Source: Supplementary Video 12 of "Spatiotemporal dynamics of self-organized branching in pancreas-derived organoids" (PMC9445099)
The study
The authors embed single primary mouse pancreatic ductal adenocarcinoma (PDAC) cells in floating collagen I gels, film the organoids that grow from them over about two weeks, and use inhibitors to test which cell processes matter for their shape.

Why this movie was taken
It is one of the drug tests. Batimastat, a broad inhibitor of matrix metalloproteinases (enzymes that degrade extracellular matrix), is present at 10 µM, from day 7 to day 10 of culture. The methods say drugs were generally added just before imaging. The mouse genotype is not stated for this movie (probably Ptf1a-Cre; Kras G12D). Left: nuclei stained with SiRDNA (white). Right: bright field of the same field. Both are maximum projections of confocal stacks. One image every 20 min; printed clock (hh:mm:ss) from 00:00:00 to about 65:20:00. Scale bar 100 µm. There is no untreated control in this file.

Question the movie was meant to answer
How do the organoid, its branches and their tips behave over time while matrix metalloproteinases are inhibited?

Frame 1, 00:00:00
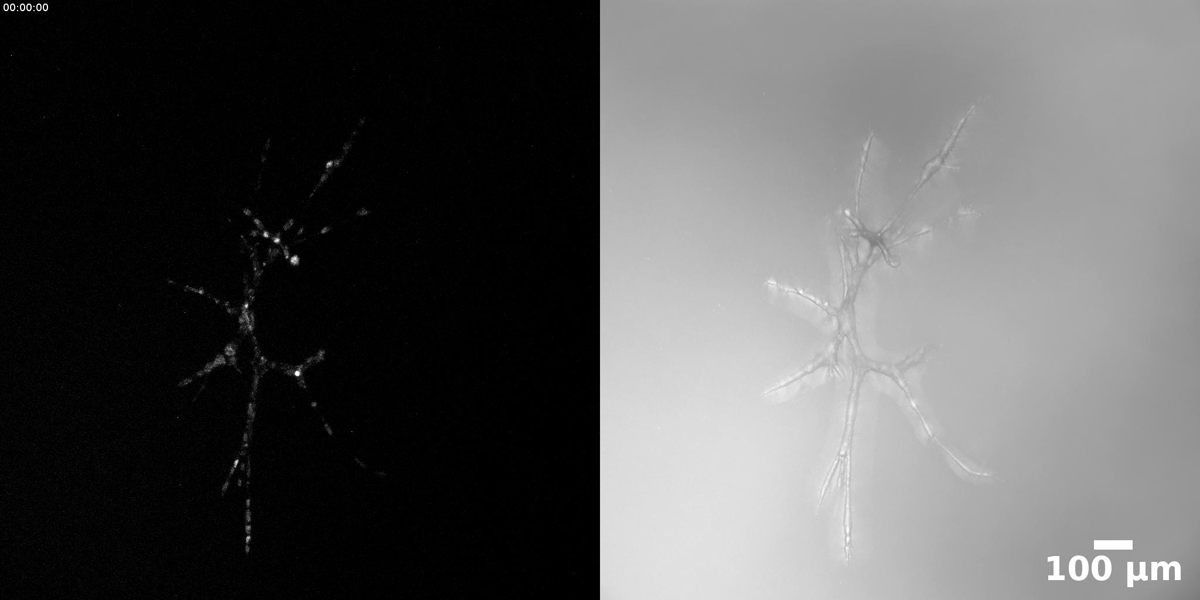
This organoid is a colony of pancreatic tumour cells, presumably grown from one cell, that has spent a week building a branched network in collagen I. Such branches normally extend as cells at the tips protrude, pull on fibres and move forward, with cells behind following and dividing. The fibrillar gel has pores narrower than a nucleus, so advance generally requires cells to cut collagen with matrix metalloproteinases, notably membrane-bound MT1-MMP, or to push and pull it aside. Batimastat blocks the cutting, so the movie asks whether branches can still invade, hold their length or widen by force and proliferation alone.

At the start the organoid is already about 1.2 mm long and in an elongated, invasive state. SiRDNA shows nuclei crowded in the central trunk and its junctions but lined up in single file along the outer branches, some stretched along the branch axis, as expected of cells confined in narrow tracks. The branches taper to thin tips, and no lumen is evident. A few compact, very bright nuclei could be mitotic or dying; one frame cannot tell. Since drug was probably added just before imaging, this architecture most likely reflects growth with proteases active, and is the baseline for what follows.

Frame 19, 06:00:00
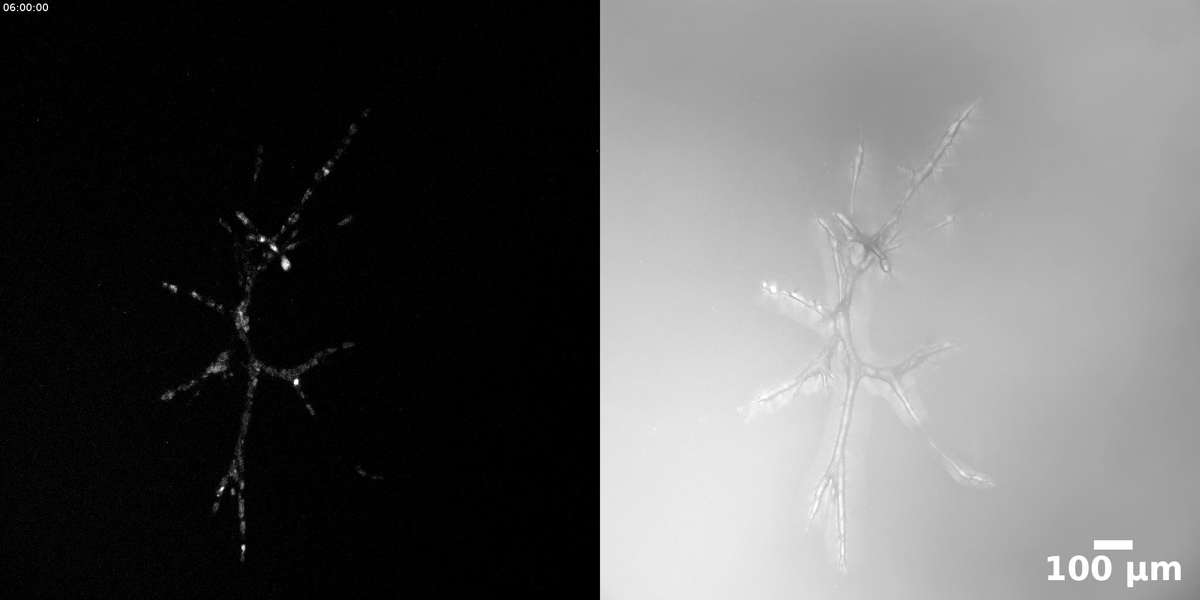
Branches keep invading during the first six hours with batimastat, but not all together: cells push some forward while leaving or drawing back from others. The lower left branch gains roughly 50-60 µm, and the short right side-branch 70-90 µm, its nuclei moving outward steadily as a file. The upper left branch holds its length and its tip grows lumpy. On the long lower right branch, mid-branch nuclei shift back toward the trunk while the tip cells stay out, joined only by a thinning strand, so cohesion there is probably failing under opposing pulls. Right of the upper hub, an outlying nucleus first moves about 30 µm outward, then comes back about twice as far, mostly after 04:00.

Cells also keep dividing. The tip cell of the main lower branch rounds up at 01:00-01:20 around a chromatin bar, a lower left cell separates into two compact chromatin masses between 04:20 and 04:40, and an upper left cell rounds and splits at about 05:00-05:40. Proliferation therefore still feeds the branches.

This mix suggests that traction still works. Cells may be using tracks cut earlier, deforming fibres, or retaining protease activity if inhibition is incomplete; without a control, slowing cannot be judged. At least two compact, bright nuclei persist throughout, too long for normal mitosis, so they are dying or simply strongly stained.

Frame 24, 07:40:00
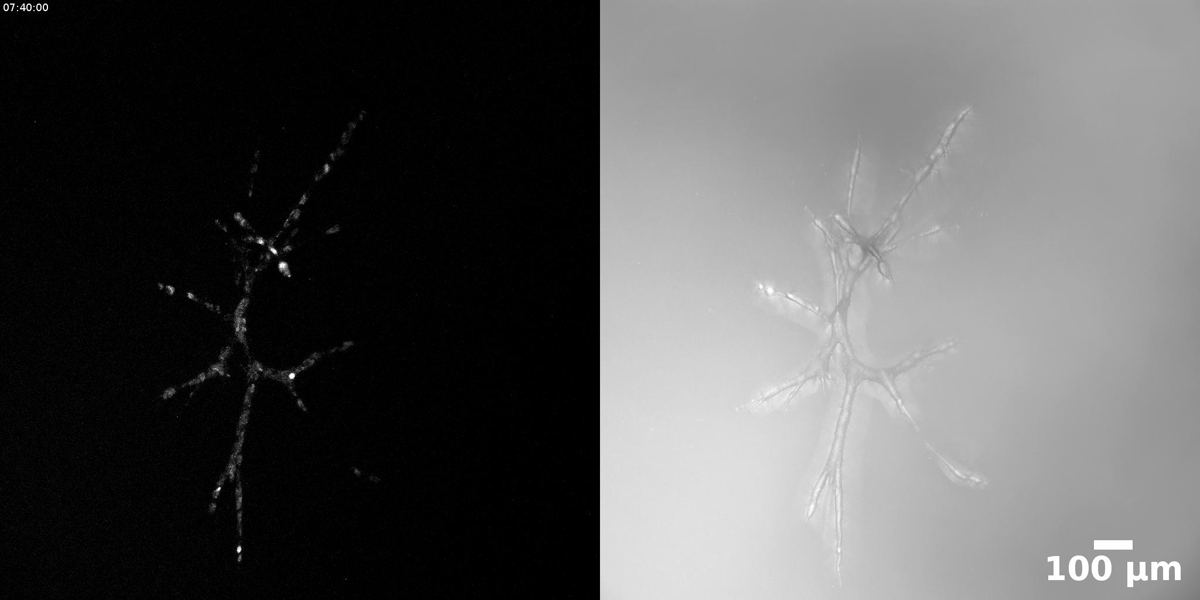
Retraction now outweighs advance, with cells still moving but mostly inward. On the long lower right branch, the mid-branch nuclei draw another 20-25 µm toward the trunk. The tip cells, which had stayed out, now shift back slightly, yet the strand between them survives, thin and taut. That fits continued load-bearing, though the tip may also be losing its own grip. Near the upper hub, an elongated outlying nucleus travels about 35 µm inward along a thin process, mostly in the first hour, and the innermost nucleus of the upper thin branch slides about as far toward the hub while that branch's tip roughly holds.

The lower left and right side-branches, which had been gaining, hold their length or slip back. The main lower tip alone sends a fine protrusion 30-40 µm ahead while its leading nucleus stays put. Without proteolysis a nucleus could be stopped by narrow pores, but such lags also occur in ordinary stepwise migration.

On that same branch a cell divides: it rounds up at 06:40 with its chromatin in a plate across the branch, and by 07:00 two bars have separated along the branch axis. Proliferation thus continues under batimastat, and this division adds a cell lengthwise within the confined file.

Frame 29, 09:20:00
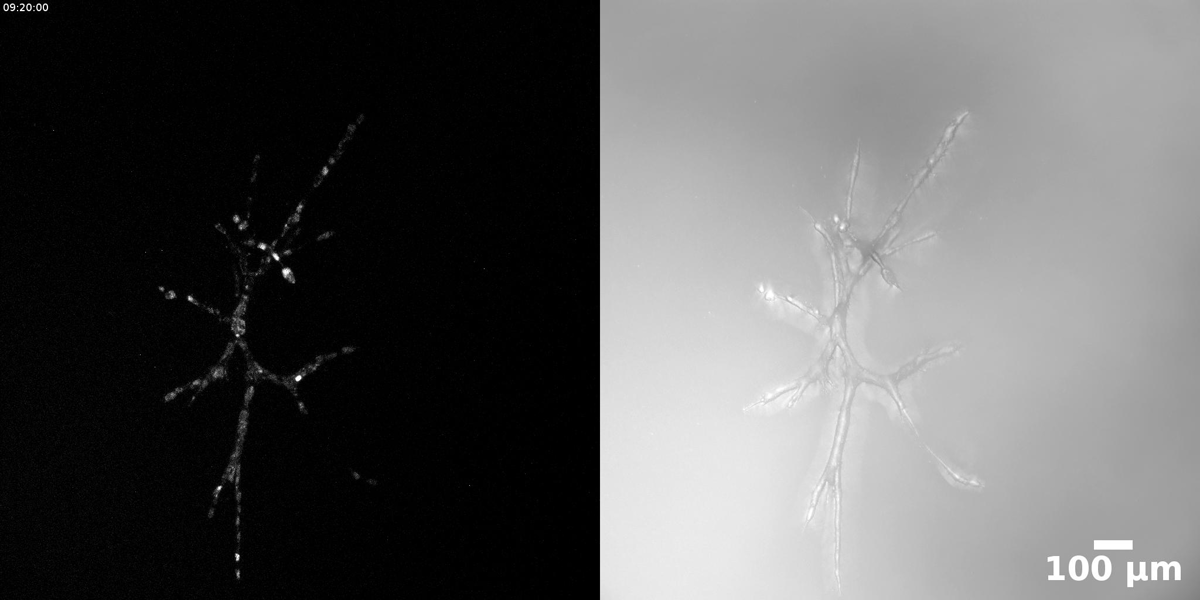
The main lower branch completes a step of invasion under batimastat: its leading nucleus, which had lagged behind the fine protrusion, moves about 35-45 µm forward, mostly between 08:00 and 08:40, while the protrusion's end advances much less. The nucleus pulls away from the bright one behind it. This weakens the earlier idea that a narrow pore had stopped it and better fits stepwise migration, in which actomyosin pulls or pushes the nucleus into an anchored protrusion. Whether that space was cut earlier or opened by force cannot be told.

Elsewhere retraction slows. The long lower right branch keeps its strand, with its tip cells nearly stationary. Near the upper hub, the outlying nucleus travels only another 10-20 µm inward, while the innermost nucleus of the upper thin branch keeps sliding toward the hub. The blunt process below the hub extends slightly.

On the hub's upper left side, a cell rounds up at about 08:40, shows a bar of chromatin across it at 09:00, and by 09:20 has paired chromatin masses in a less regular outline. It is therefore probably dividing, not losing adhesion, the second division seen within three hours.

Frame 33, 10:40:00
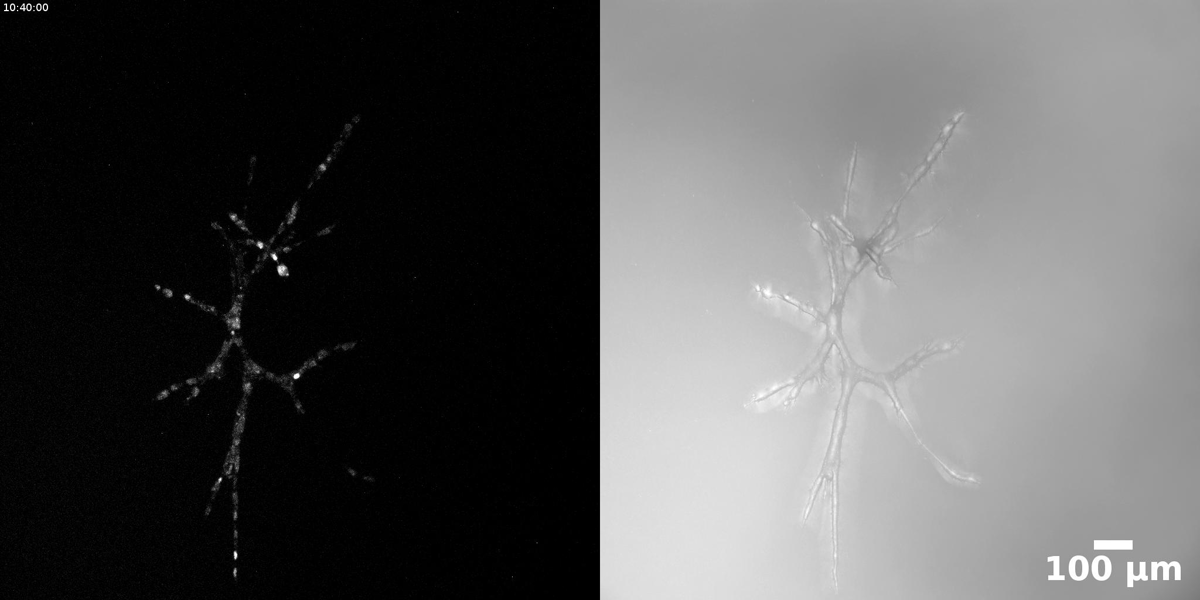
The organoid is mostly holding its territory now. Its cells remodel individual branches rather than advancing or retreating together. The lower left branch consolidates: its fine protrusion draws back about 15 µm, mostly after 10:00, while its leading nucleus edges forward by perhaps 10 µm. The nucleus can therefore still move into space occupied by the protrusion, but no new track is gained. The right side-branch nuclei creep outward by up to 20 µm. The main lower tip holds after its earlier step.

At the upper hub, the right-hand process lengthens about 20 µm and its nucleus stops travelling inward. The blunt process below reverses, drawing its bright nucleus about 15 µm toward the hub. Such local reversals suggest a changing balance between adhesion and contraction, not general paralysis by batimastat.

The rounded cell on the hub's upper left is no longer distinct; its place is taken by elongated cells with nuclei in a short file. This is what respreading after division would produce, so the process has probably gained a cell rather than lost one. The long lower right strand persists, so its failure is not imminent.

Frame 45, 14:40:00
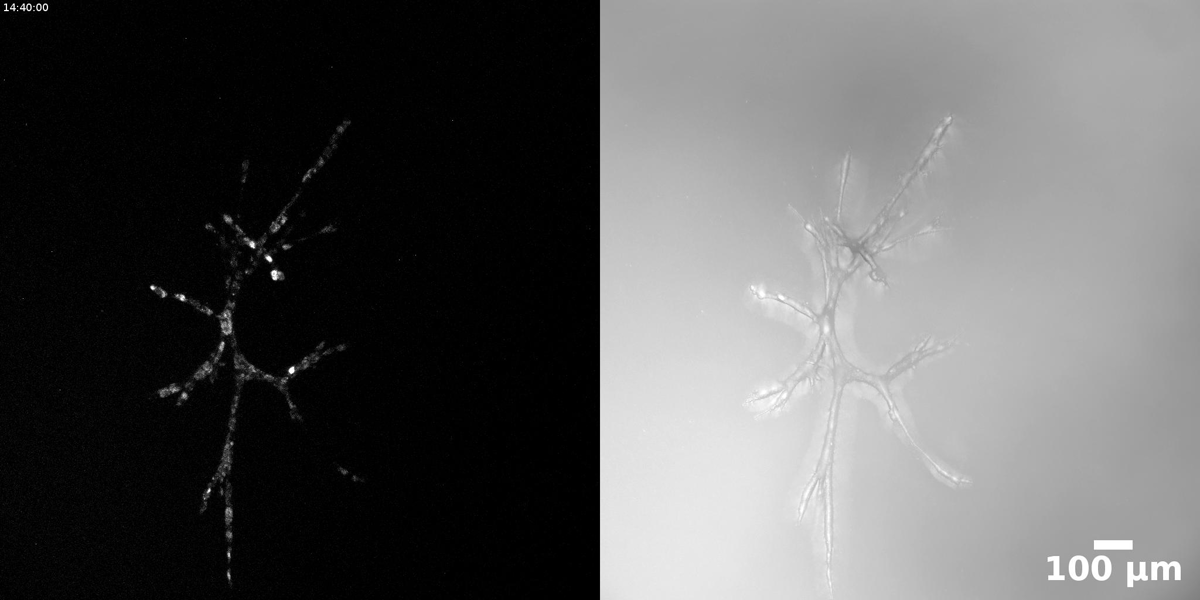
Protrusion and branch advance now look separated: cells keep probing the collagen, but most tips gain little ground. Allowing for a shared drift of the gel of 15-20 µm, the lower left branch draws back about 20 µm, and its nuclei crowd near the tip. Its outline and that of the right side-branch become ragged with fine, splayed projections, clearest after about 12:40, while the right side-branch's nuclei do not advance. The main lower tip is an exception, creeping 15-20 µm forward. In human mammary organoids, an MMP inhibitor likewise stopped tip invasion while filopodia still formed (PMC8115695), which would fit here. Loss of adhesion or ordinary pausing could look similar.

Cells are still motile along existing structures. At the base of the long lower right branch, the nuclei reverse their earlier retraction and move roughly 25 µm outward, probably re-entering a track already opened, while the distant tip cells and connecting strand hold. At the upper hub, the right-hand process lengthens further and its nucleus reverses direction, following 25-30 µm outward, mostly by 12:20. It is thus returning over ground it gave up earlier.

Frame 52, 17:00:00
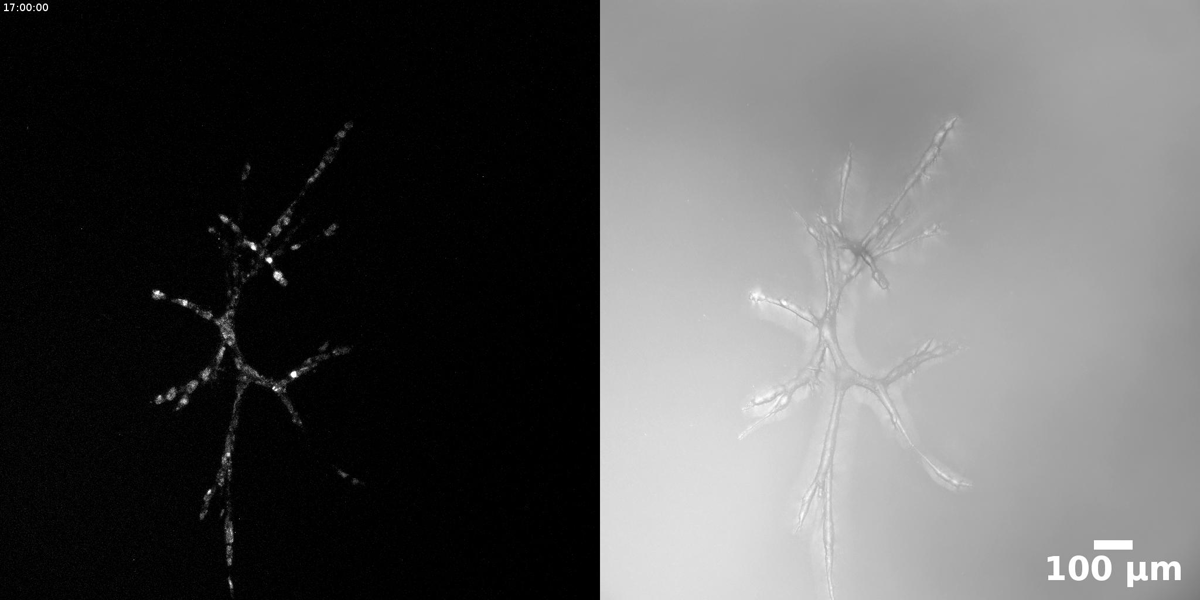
Cells of the lower left branch restart exploration where the tip had drawn back. A slender process emerges from the branch's lower side, mostly between 15:00 and 16:00, and reaches roughly 60 µm beyond the old front before slowing sharply. It then persists for at least an hour, so it probably has some grip on the collagen, unlike the short, splayed projections seen before.

The branch's nuclei loosen from their crowded cluster into two short rows, but SiRDNA shows none in the new process. Narrow pores under batimastat could hold the nuclei back, but the main lower branch earlier had a nucleus catch up hours later, so a normal lag remains possible.

In the lower fork, the opposite happens: a small nucleus leaves the crotch between the two arms and travels about 45 µm outward along a barely visible track. Nuclei can thus still move outward under batimastat where a path exists or can be pushed open. The main lower tip also creeps forward to the edge of the field, so its true end is no longer seen.

Below the upper hub, the blunt, round-ended process stretches outward late by about 15 µm, its bright nucleus shifting only slightly. The right side-branch, long lower right strand and upper branches hold.

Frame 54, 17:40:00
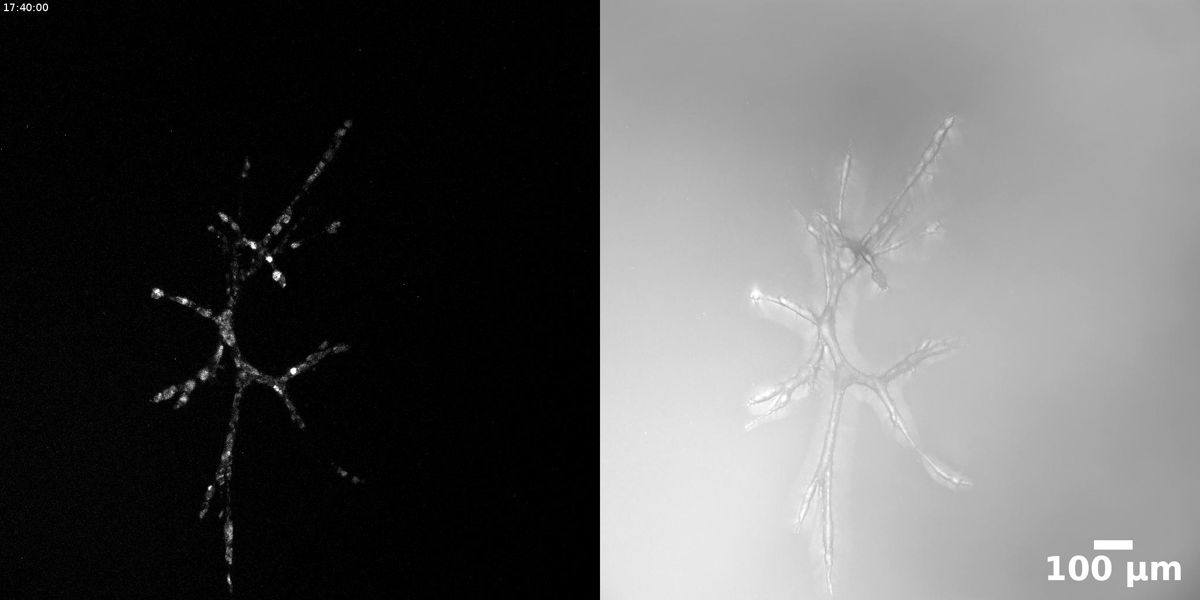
Cells of the lower left branch pull back the exploratory process they had just extended. Allowing for a slight gel drift, its tip withdraws about 25-30 µm toward the branch, nearly all in the first 20 minutes, then stays put. The process therefore keeps roughly half its earlier gain. My earlier suggestion that it had some grip now holds, at best, for what remains: its distal end was probably released from the collagen, or contraction overcame its adhesions. SiRDNA still shows no nucleus entering it, so this probe has not become a cell-bearing track. Batimastat may favour such failed attempts by leaving the fibres uncut, but protrusions commonly retract in untreated 3D migration too.

Below the upper hub, the cell-bearing end of the blunt process widens and becomes ruffled without clearly advancing, and its bright nucleus looks more compact. Local contraction or protrusive activity could do this. The other branches, including the long lower right strand, hold.

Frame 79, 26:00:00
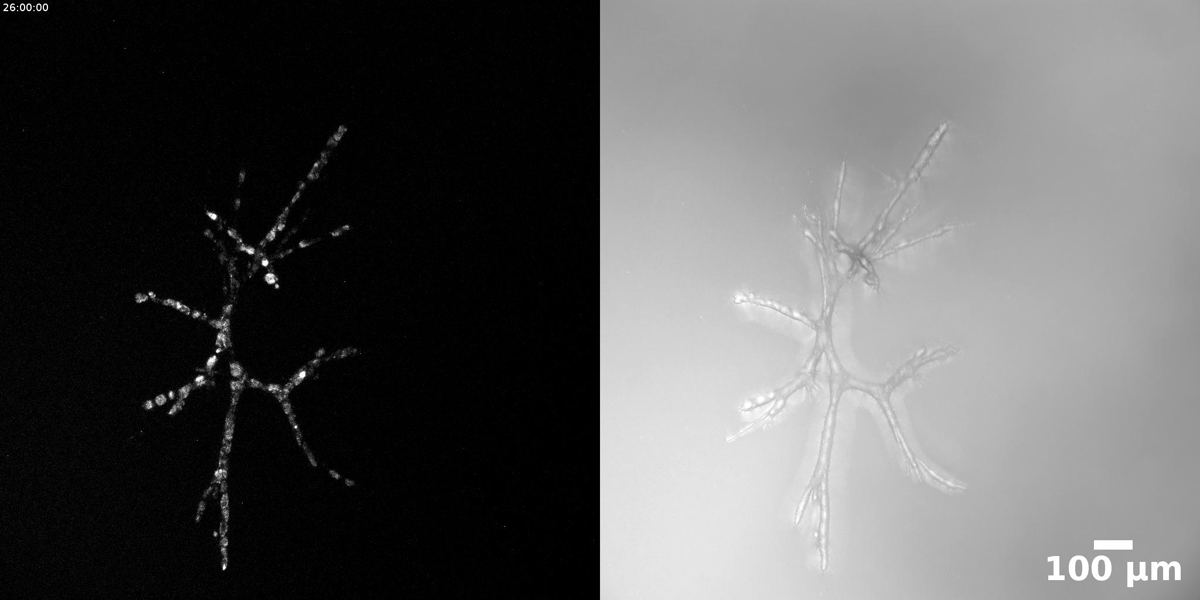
Cells refill the long lower right branch, which argues against my early suspicion that its cohesion was failing. The mid-branch nuclei advance about 100 µm outward, fastest in the first few hours, while the tip cells barely move, so the gap between them shrinks from roughly 150 to 50 µm. The surviving strand evidently served as a route. Followers probably reuse a track already cut and held open, which would need little new proteolysis.

At the upper hub, the right-hand process's nucleus elongates and moves outward by about 50 µm, mostly early, while the process also lengthens. This regains ground the same nucleus held in the first hours, so it too fits reuse of an old track. The upper left branch gains about 30 µm. The isolated nucleus in the lower fork travels about another 50 µm outward by 21:40, then stops.

Elsewhere losses mount. The main lower tip retracts at least 50 µm, fastest between 20:20 and 22:00. The lower left probe re-extends until about 23:20, then partly withdraws, still without a nucleus. On the hub's upper left process, a spindle-shaped tip cell shrinks at 21:40: its nucleus turns compact and bright within one 20-min step and stays so, and small fragments remain where it had stretched. It has probably died.

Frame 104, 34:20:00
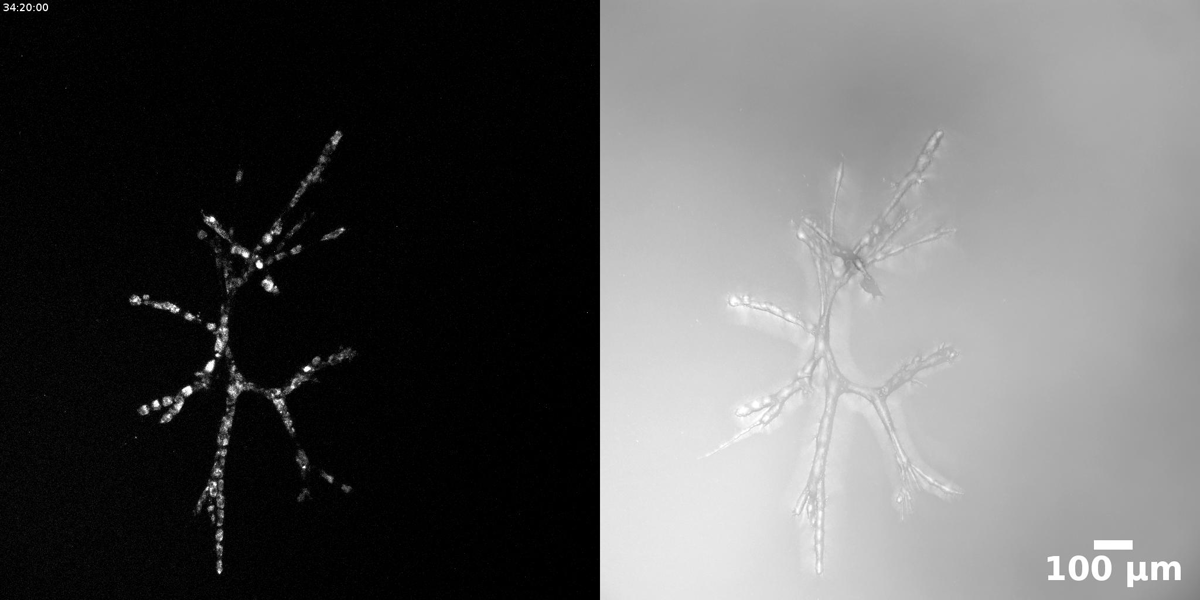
Cells open a new side-branch near the outer end of the long lower right branch, the strongest sign so far of nuclear-scale invasion under batimastat. The follower cells turn aside instead of closing the gap to the nearly stationary tip cells. The sprout holds a nucleus by 28:00, and SiRDNA signal reaches most of its roughly 100 µm length by about 30:00, then barely advances, while its end stays splayed. My earlier view that these cells merely reuse an old track therefore covers only part of their route. Nuclei may be squeezing through fibres displaced by force, using residual protease activity, or entering a gap not resolved before.

The lower left probe extends about 65 µm beyond its last end, mostly between 27:20 and 31:40, roughly half of it over ground it had reached around 23:20. It holds, but still contains no visible nucleus.

Other cells travel back. The trailing nucleus of the upper thin branch slides some 75 µm to the hub by about 30:00, and the isolated nucleus in the lower fork returns about 50 µm toward the crotch, so it was a motile cell, not debris. The fork's left arm withdraws about 30 µm, its nuclei crowding at the base. Such back-and-forth traffic shows motility persisting while net extension stays small.

